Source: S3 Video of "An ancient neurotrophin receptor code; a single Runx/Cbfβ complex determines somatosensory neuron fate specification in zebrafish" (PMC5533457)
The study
The authors use zebrafish embryos and larvae to ask which neurotrophin receptors and ion channels different somatosensory neurons express, and use runx1, runx3 and cbfb mutants to test what these genes do in those neurons and in behaviour.

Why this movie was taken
It is one of a set of tail-deflection tests in which wild-type and runx1 mutant larvae receive vehicle, the noxious chemical AITC (allyl isothiocyanate, mustard oil) or touch on the tail. This one is a wild-type larva given AITC. The larva is embedded in 1.5% agarose, with the agarose around the tail cut away so the tail is free. A 50 ms pressure pulse delivers 150 µM AITC in 1% DMSO; red is phenol red added to make the solution visible, not a cell marker. Age is 3 dpf in the methods and figure legend, but 5 dpf in the results text. Single view, camcorder at 60 frames per second; the time between frames of this file and the scale are not given.

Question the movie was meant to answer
What, if anything, does the tail do when AITC is puffed onto it, and when relative to the puff?

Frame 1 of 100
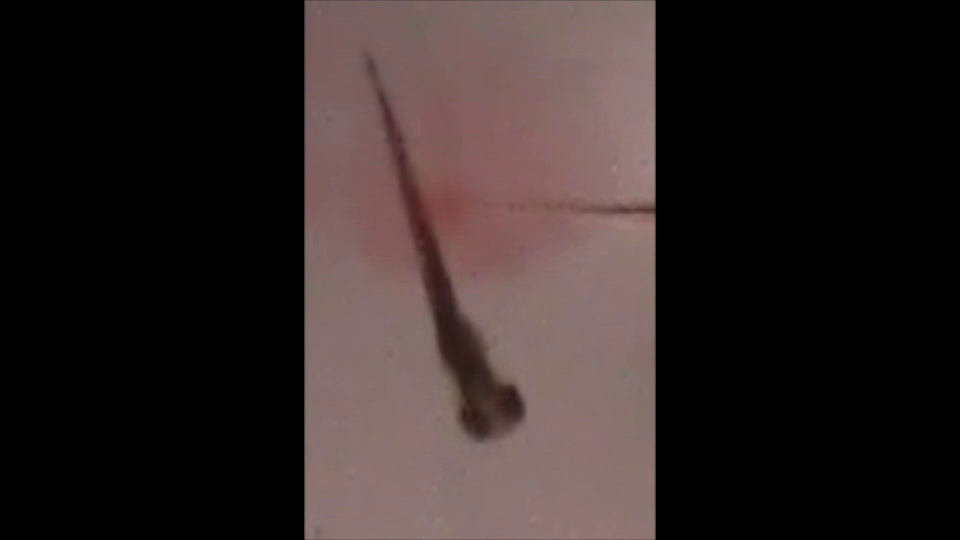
The larva's trunk and tail work as a sensorimotor circuit. Somatosensory neurons, mainly Rohon-Beard cells in the dorsal spinal cord with dorsal root ganglion neurons joining them at this age, spread free endings through the skin. In other zebrafish work, AITC opens TRPA1 (the Trpa1b paralogue) in a subset of these neurons by covalently modifying channel cysteines. Their spikes excite spinal interneurons and, through ascending paths, hindbrain neurons, which drive motor neurons and the segmental muscle. Contraction on one side bends the tail, and alternation between sides makes it beat. With the body held in agarose and the tail free, tail deflection is the readout of whether a chemical stimulus on the skin reaches the muscles.

The tail now lies straight in line with the trunk, with no bend that would show one side contracting harder than the other. That fits a resting motor system, though one frame cannot exclude a passage through midline during movement. The phenol red solution already surrounds the mid-tail, densest between the skin and the pipette tip, with a fainter halo reaching across to the far side. The skin has therefore probably met some AITC already, from pipette leak, an earlier puff or this pulse just delivered, so this frame is not a clean pre-stimulus baseline.

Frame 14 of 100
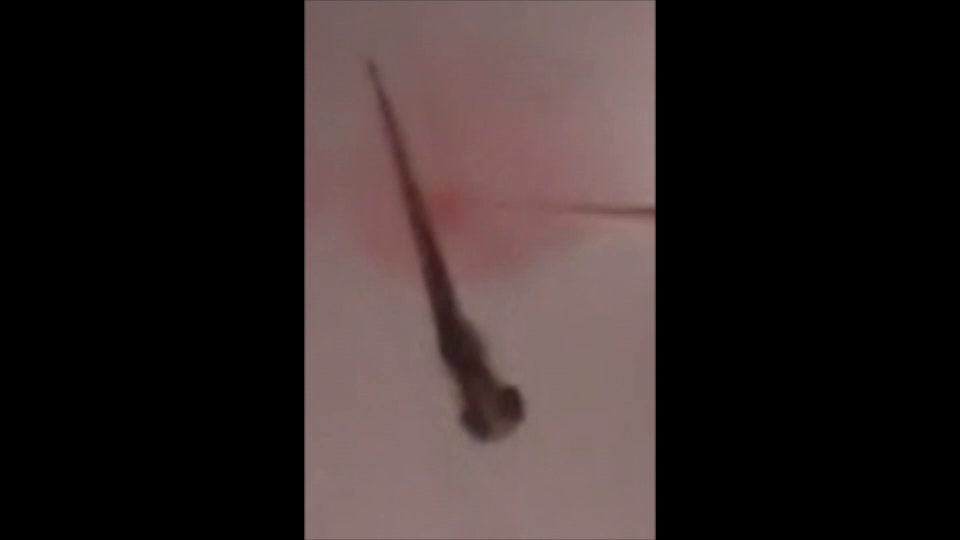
The motor circuit stays quiet: the trunk and tail keep the same straight line from frame 1 to frame 14. This sustained posture makes rest much more likely than the passage through midline I left open before. A brief dark curve beside the mid-tail is a blocky video-coding error, not a bend, since the tail itself is still straight in that frame.

The phenol red cloud also holds its place and spread, densest at the skin facing the pipette, with no clear new jet. So the dye near the tail is not, by itself, making the larva move during this stretch. Leaked AITC may be too dilute, or sensory endings may not yet have been driven to threshold. AITC must cross the skin and react with TRPA1 cysteines, so a lag after exposure is plausible. Neuronal firing is not visible here, so silence in the muscles does not prove silence in the sensory neurons.

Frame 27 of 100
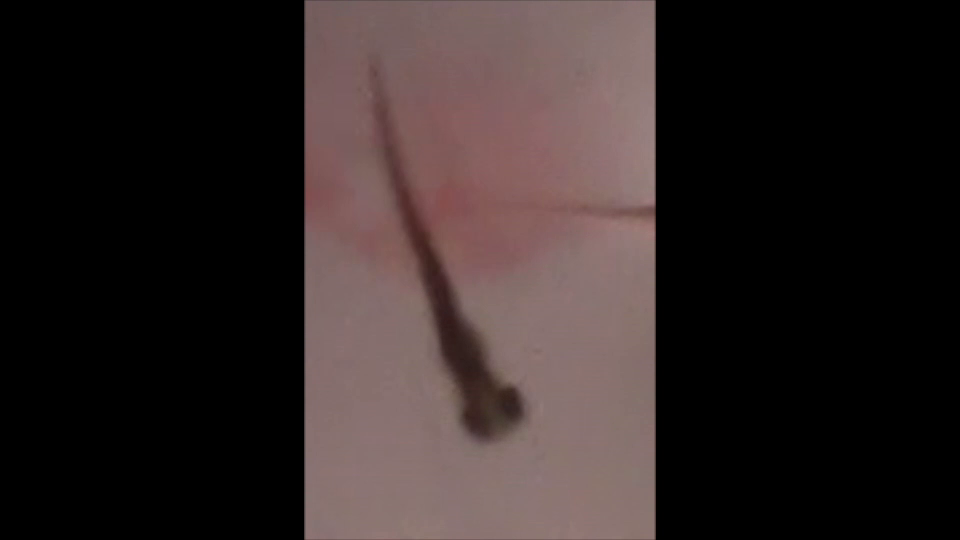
The AITC puff reaches the larva, and its tail is being pushed rather than swimming. The tail holds its straight line through frame 26. By frame 27 the stretch level with the pipette has moved away from it by about half a tail's width, while the tip lags, so the tail is briefly hollow toward the pipette. Contraction on the pipette side would carry the tip toward the pipette, but no part of the tail has moved that way. A jet striking the mid-tail would give this shape: the pushed segments go first and the thin tip trails in the water.

The dye marks the pulse. The old cloud has thinned beside the tail and a patch has been thrown well beyond its far side, in line with the pipette, although the jet itself is not distinct. In the companion movies, puffs of vehicle, or of AITC onto a runx1 mutant, push the tail the same way. The puff therefore begins between frames 26 and 27. It delivers fresh AITC and a mechanical stimulus together, and nothing here yet shows that sensory input has reached the muscles.

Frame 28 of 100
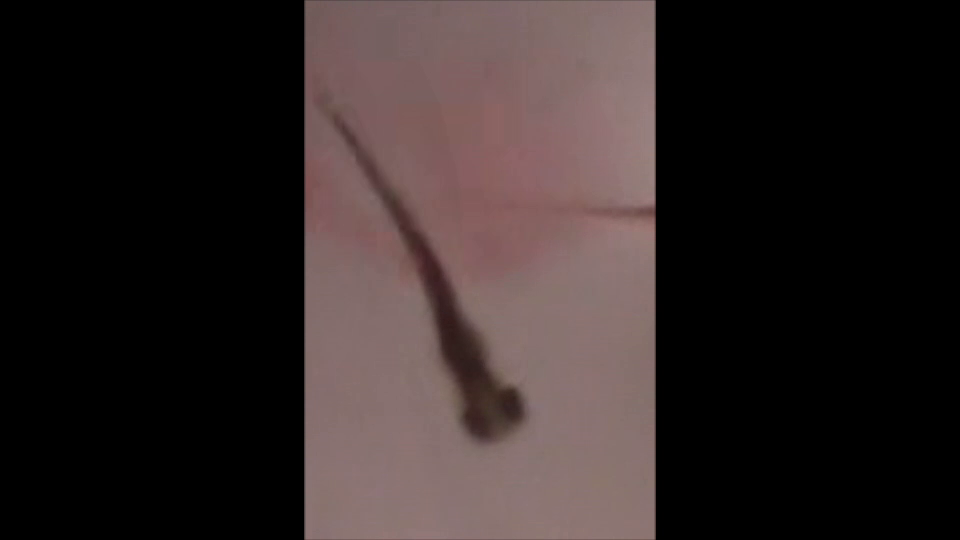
The larva's tail is still being carried away from the pipette by the puff. Within one frame step the displacement grows several-fold along the whole free tail, and the tip, which lagged at frame 27, has now followed. The bend lies between the anchored front trunk and the level of the jet, where a flexible tail would fold when pushed partway along. This is one continuous movement in one direction, so it gives no evidence of alternation between the two sides.

The dye spot by the skin disperses in the same step, as expected if the pulse is still driving fluid past the mid-tail. A runx1 mutant puffed with AITC in a companion movie folds in the same way, with a smaller push. Contraction on the far side could add to the movement here, since a reflex away from a touch would have the same direction, but the jet alone is enough to explain it. The push also spreads AITC along the skin, so chemical exposure of the sensory endings probably rises sharply now.

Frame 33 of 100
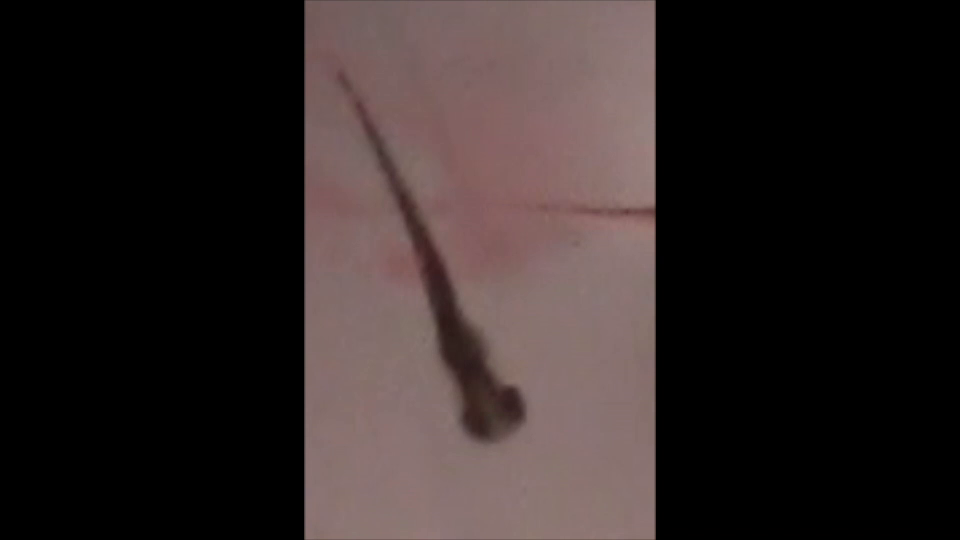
The larva's tail is springing back passively after the puff. The displacement away from the pipette peaks in frame 29, then eases back, and by frame 33 the distal tail has recovered about two-thirds of the way to its starting line. The steps shrink from frame 31 on, and the tail does not overshoot. That is how a bent elastic rod of notochord, muscle and skin would return against water drag once the jet stops. A runx1 mutant puffed with AITC in a companion movie springs back over a similar number of frames without beating. Slow release of muscle tension could contribute, but is not needed.

The push built up over three frames, 27 to 29. That would fit the 50 ms pulse if the file keeps the camera's 60 frames per second, though the interval is not given. Diluted dye still touches the mid-tail. Sensory neurons there may already be firing, as AITC crosses the skin and reacts with TRPA1, but the motor circuit has shown no clear response yet.

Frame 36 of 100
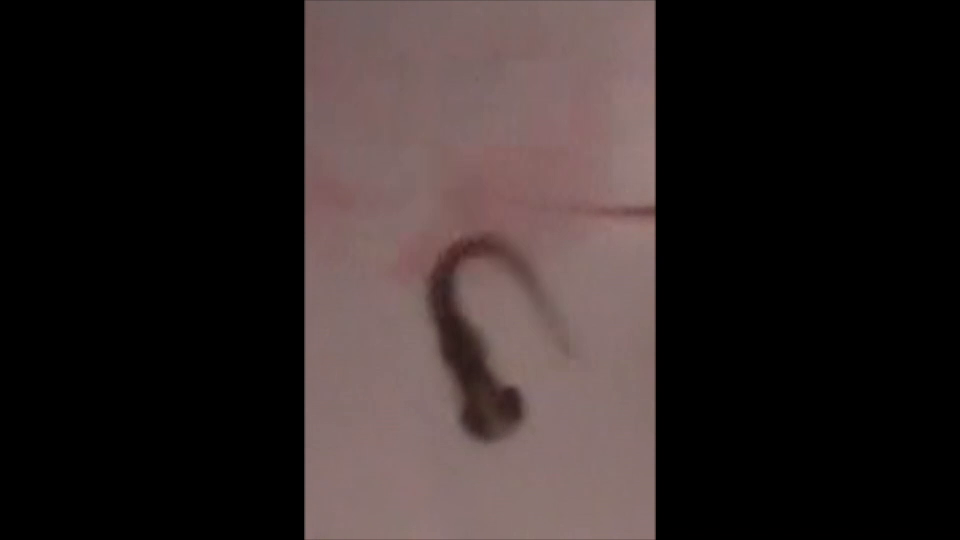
The larva's motor circuit fires, giving the first movement that the puff cannot explain. The tail had not finished springing back, and now it is folded into a hairpin toward the pipette, its tip pointing back toward the head while the head and front trunk stay anchored. The bend needs strong, nearly synchronous contraction of many segments on the pipette side, with the opposite side presumably inhibited. A jet from the pipette would push the other way. The blurred tip shows it is still moving.

Frames 34 and 35 repeat the image of frame 33, so they do not show a pause. An earlier small bend, or the start of this one, could be hidden there. The hairpin comes nine file frames after the puff began to move the tail. If each new image is one camera frame at 60 per second, that is about 0.12 to 0.15 s.

The shape resembles the C-bend of larval escapes, which in other work is driven by Mauthner and related hindbrain neurons; which neurons act here is unknown. A lag after the push fits AITC crossing the skin and opening TRPA1, although the push itself may also have excited touch neurons.

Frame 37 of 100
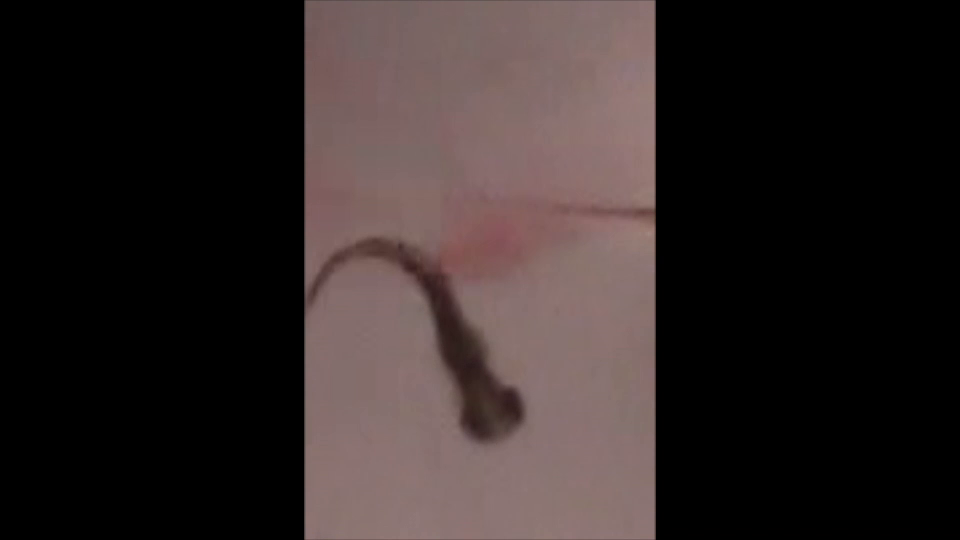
The larva follows the hairpin with a powerful counterbend. Within one frame step the tail crosses the trunk's line and curls away from the pipette, its tip again angled back toward head level, while the head and front trunk hold still. Segmental muscle on the far side must now dominate as the pipette side relaxes; recoil alone should not carry the tail this far past straight. In other larval zebrafish work, a startle C-bend is followed by a strong counterbend and then alternating tail beats (PMC3281131). Commissural inhibition, and motor drive passing down the cord, are thought to set this order. Two large opposite bends in succession are the first sign of alternation between the sides, though intermediate beats may be missed.

A compact dye patch now fills the space on the pipette side, tapering toward the tip, and is denser than the dye left there after the puff. The sweeping tail probably drew AITC solution from the pipette behind it, but a second small puff is possible, so renewed chemical or mechanical stimulation cannot be ruled out. A jet might assist this direction, but would not readily explain the strong curl or the preceding hairpin toward the pipette.

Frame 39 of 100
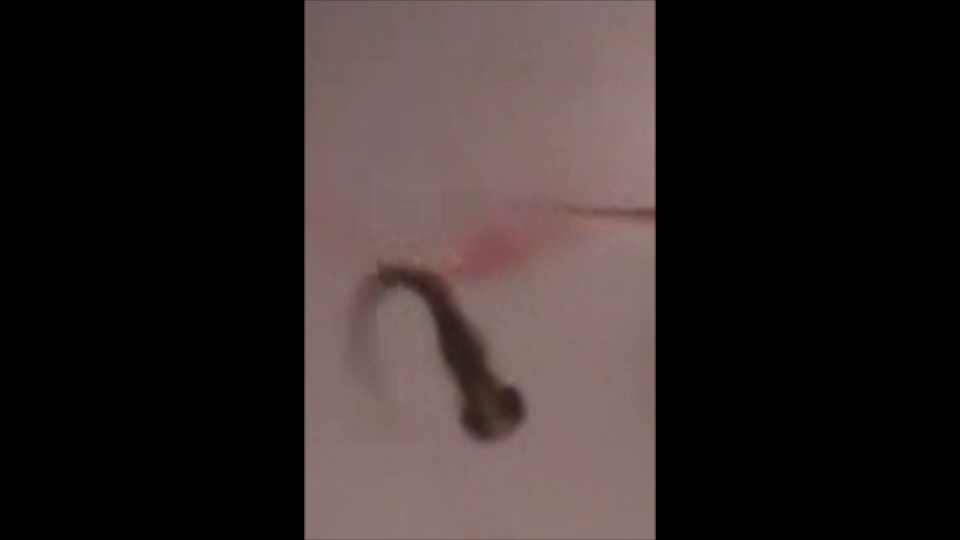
The larva bends even further away from the pipette, so the counterbend of frame 37 was not yet its full excursion. By frame 39 the tail has folded into a tight hook, with its distal half running back alongside the trunk. Segmental muscle on the far side is probably still shortening strongly, with the opposite side relaxed. The bend's base is fairly sharp while the distal tail is smeared by motion, so the front segments have nearly stopped as the tip still whips. This fits a bend travelling tailward as motor neurons fire in sequence down the cord, plus the thin tip lagging in water, but the blur cannot show whether the tip is closing or already unwinding.

Frame 38 looks like a repeat of frame 37, so it is not evidence that the muscles held still. An unseen beat could separate these bends, but the little-disturbed dye patch on the pipette side argues against a large sweep through it. That AITC solution still reaches the skin near the bend, so continued sensory drive is possible.

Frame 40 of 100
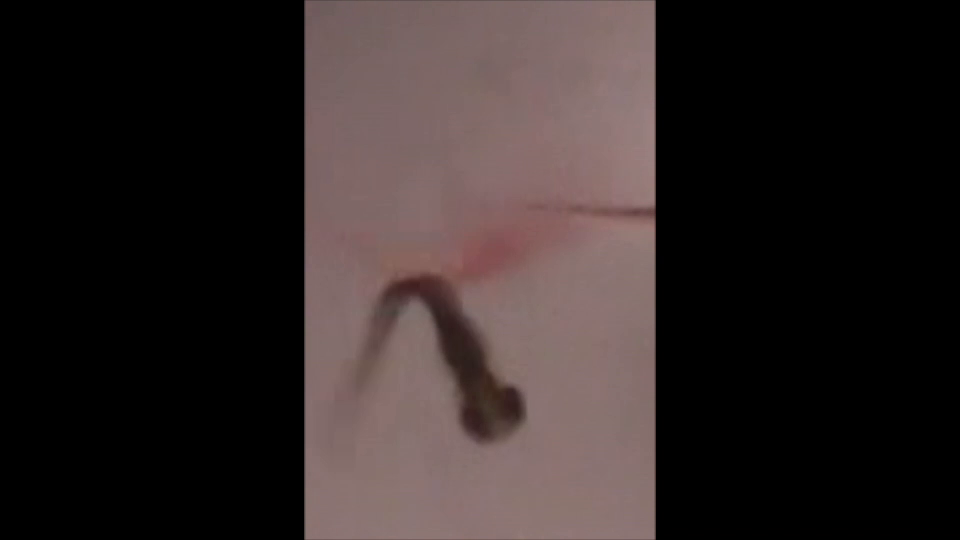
The larva keeps the strong bend away from the pipette, but the curvature has been redistributed along the tail. Segmental muscle on the far side is probably still holding the front of the free tail, where the arch has narrowed and the tightest curve now lies closer to the trunk. The distal tail, which hooked inward at frame 39, has straightened and flares away from the body, its faint, blurred tip still moving near head level. Distal far-side muscle may be relaxing, pipette-side muscle there may be starting to contract, or the thin tip may be lagging against water drag.

This weakens my frame 39 reading of a single bend travelling tailward, because the apex has not moved toward the tip. A fresh beat between frames could produce the same change, although the dye patch is again little disturbed. That patch still reaches the outer side of the bend, so AITC contact probably continues, with no new jet evident.

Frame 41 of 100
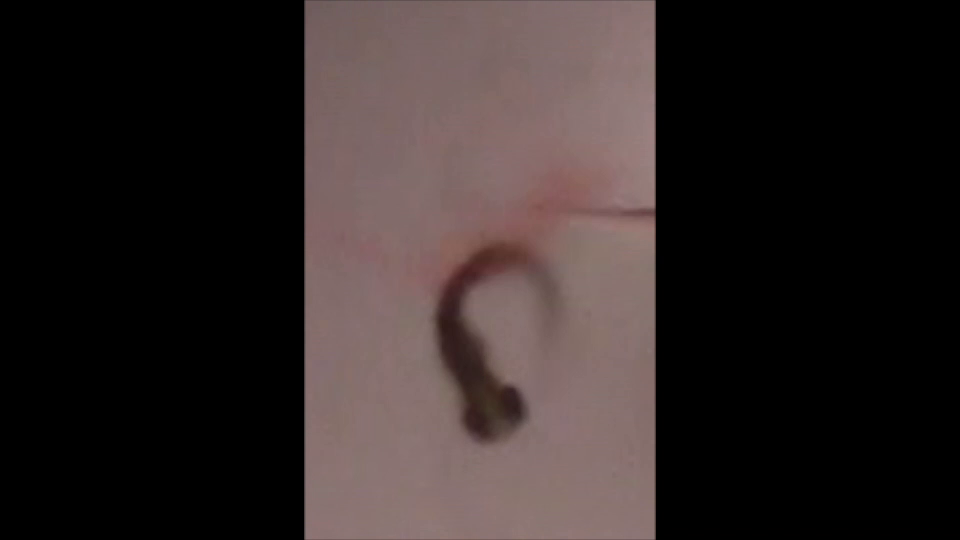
The larva's motor circuit switches sides again, giving a third large bend in alternating directions. Within one frame step the tail leaves its bend away from the pipette, crosses the trunk's line and arches into a broad loop toward it, while the head and front trunk stay anchored. Segmental muscle on the pipette side must now dominate along much of the free tail, with the far side probably released by commissural inhibition. The faint, smeared tip points back toward the head and is still moving. This makes true side-to-side beating much more convincing than at frame 37, although beats may still fall between frames. The outward flare at frame 40 now looks more like the start of this return stroke, probably helped by recoil.

The sweep has broken up the compact dye patch, leaving diluted AITC along the loop's outer side and near the pipette. Stirring may prolong skin exposure, but spinal rhythm could sustain this beat without new sensory input.

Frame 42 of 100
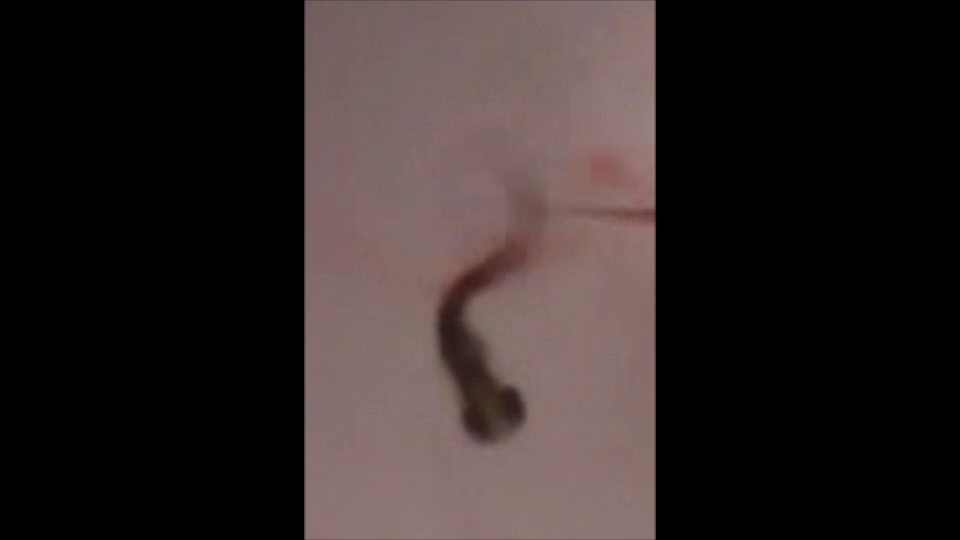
The larva is unwinding its loop unevenly, so different tail segments now bend in opposite directions. The front of the free tail still arches toward the pipette, so pipette-side muscle there probably remains tense. Farther back, the tail has swung out from beside the head and curves gently the other way, giving an S shape, with its smeared, faint end still moving fast.

Opposite bends along one body are expected when spinal circuits activate segments in sequence from head to tail. However, frame 41 showed the whole tail bent toward the pipette, so a simple head-to-tail wave should not reverse the distal part first. Either a beat fell between frames and this is the start of another pipette-side stroke, or the distal tail recoiled and whipped past straight.

The sweep has also scattered the dye, leaving one patch beyond the pipette. The distal tail passes close to the pipette tip, so touch may now add to any AITC-driven input.

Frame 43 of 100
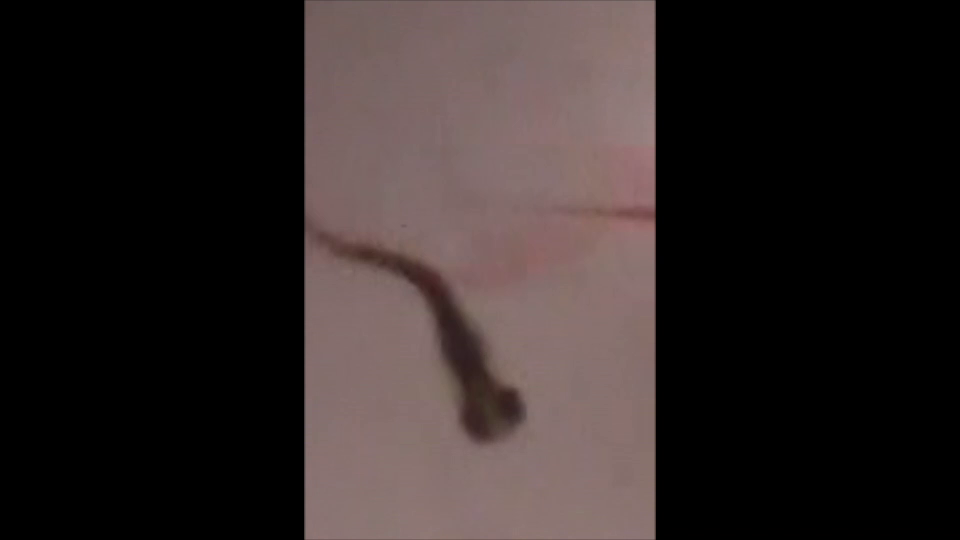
The larva's motor circuit has switched sides again, giving a fourth large bend in alternation. Within one frame step the front of the free tail goes from arching toward the pipette to bending sharply away from it, while the head and front trunk stay anchored. Segmental muscle on the far side must now dominate there, since recoil would mainly straighten the tail. The distal tail trails outward with a slight opposite curve at its end, as expected if the thin tip lags in water or more tailward segments have yet to follow.

This favours reading frame 42 as a return stroke already under way, rather than the start of another pipette-side stroke, although a missed beat remains possible. The bend is shallower than the hook at frame 39, and the tail is less smeared, so it may be slowing or weakening; one stroke cannot show that the bout is ending.

Diluted AITC remains near the bend's outer side, but most of the distal tail has swung clear of the main patch and the pipette.

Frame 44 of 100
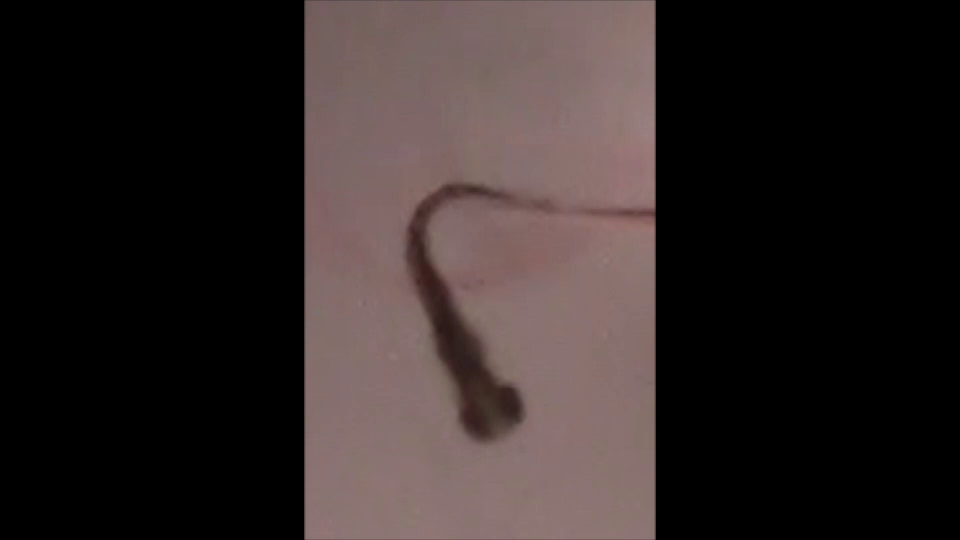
The larva's spinal circuit has alternated again, giving a fifth large bend, now toward the pipette. Within one frame step the tail crosses the trunk's line from its bend away and arches over, while the head and front trunk stay anchored. Pipette-side muscle must now dominate in the middle of the tail, since recoil would only straighten it. The front of the free tail is already nearly in line with the trunk, so the strongest curve sits farther back. That fits contraction passing tailward, with the front segments releasing first, although one posture cannot show a travelling wave.

The distal tail points across toward the pipette, not back toward the head as in the frame 36 hairpin, and it is fairly sharp. The stroke may be weaker or caught near its turning point, so the rhythm clearly continues but may be losing amplitude.

The tip reaches or overlaps the pipette, making touch input plausible, and the bend encloses diluted AITC, so chemical drive may persist too.

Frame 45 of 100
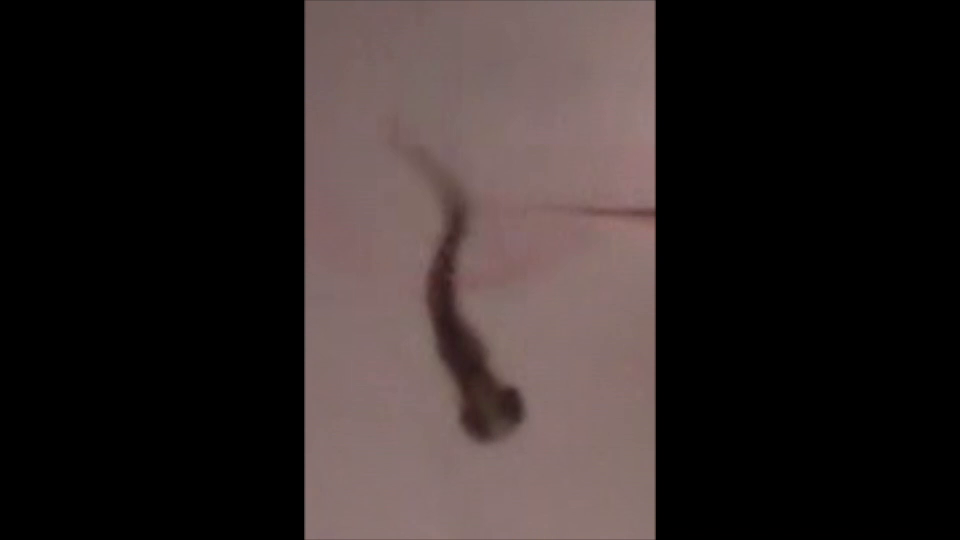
The larva's tail is caught between strokes: the broad bend toward the pipette has opened into an S. The front of the free tail now curves gently toward the pipette, where it was nearly straight at frame 44, while the distal half curves the other way. Its faint, smeared end has swung off the pipette to near the trunk's line, so it is moving fast.

Two readings fit. In the first, the far-side stroke fell between frames; its bend has passed tailward while pipette-side muscle starts contracting in front, as expected for a head-to-tail wave. In the second, the tail is still unwinding, with distal far-side muscle or drag and recoil curving its thin end. The new curve in front slightly favours the first, but the similar S at frame 42 was followed by a far-side bend.

Beating therefore continues, but this posture cannot test whether amplitude is falling. Dilute AITC still touches the mid-tail, while any touch from the pipette has ended.

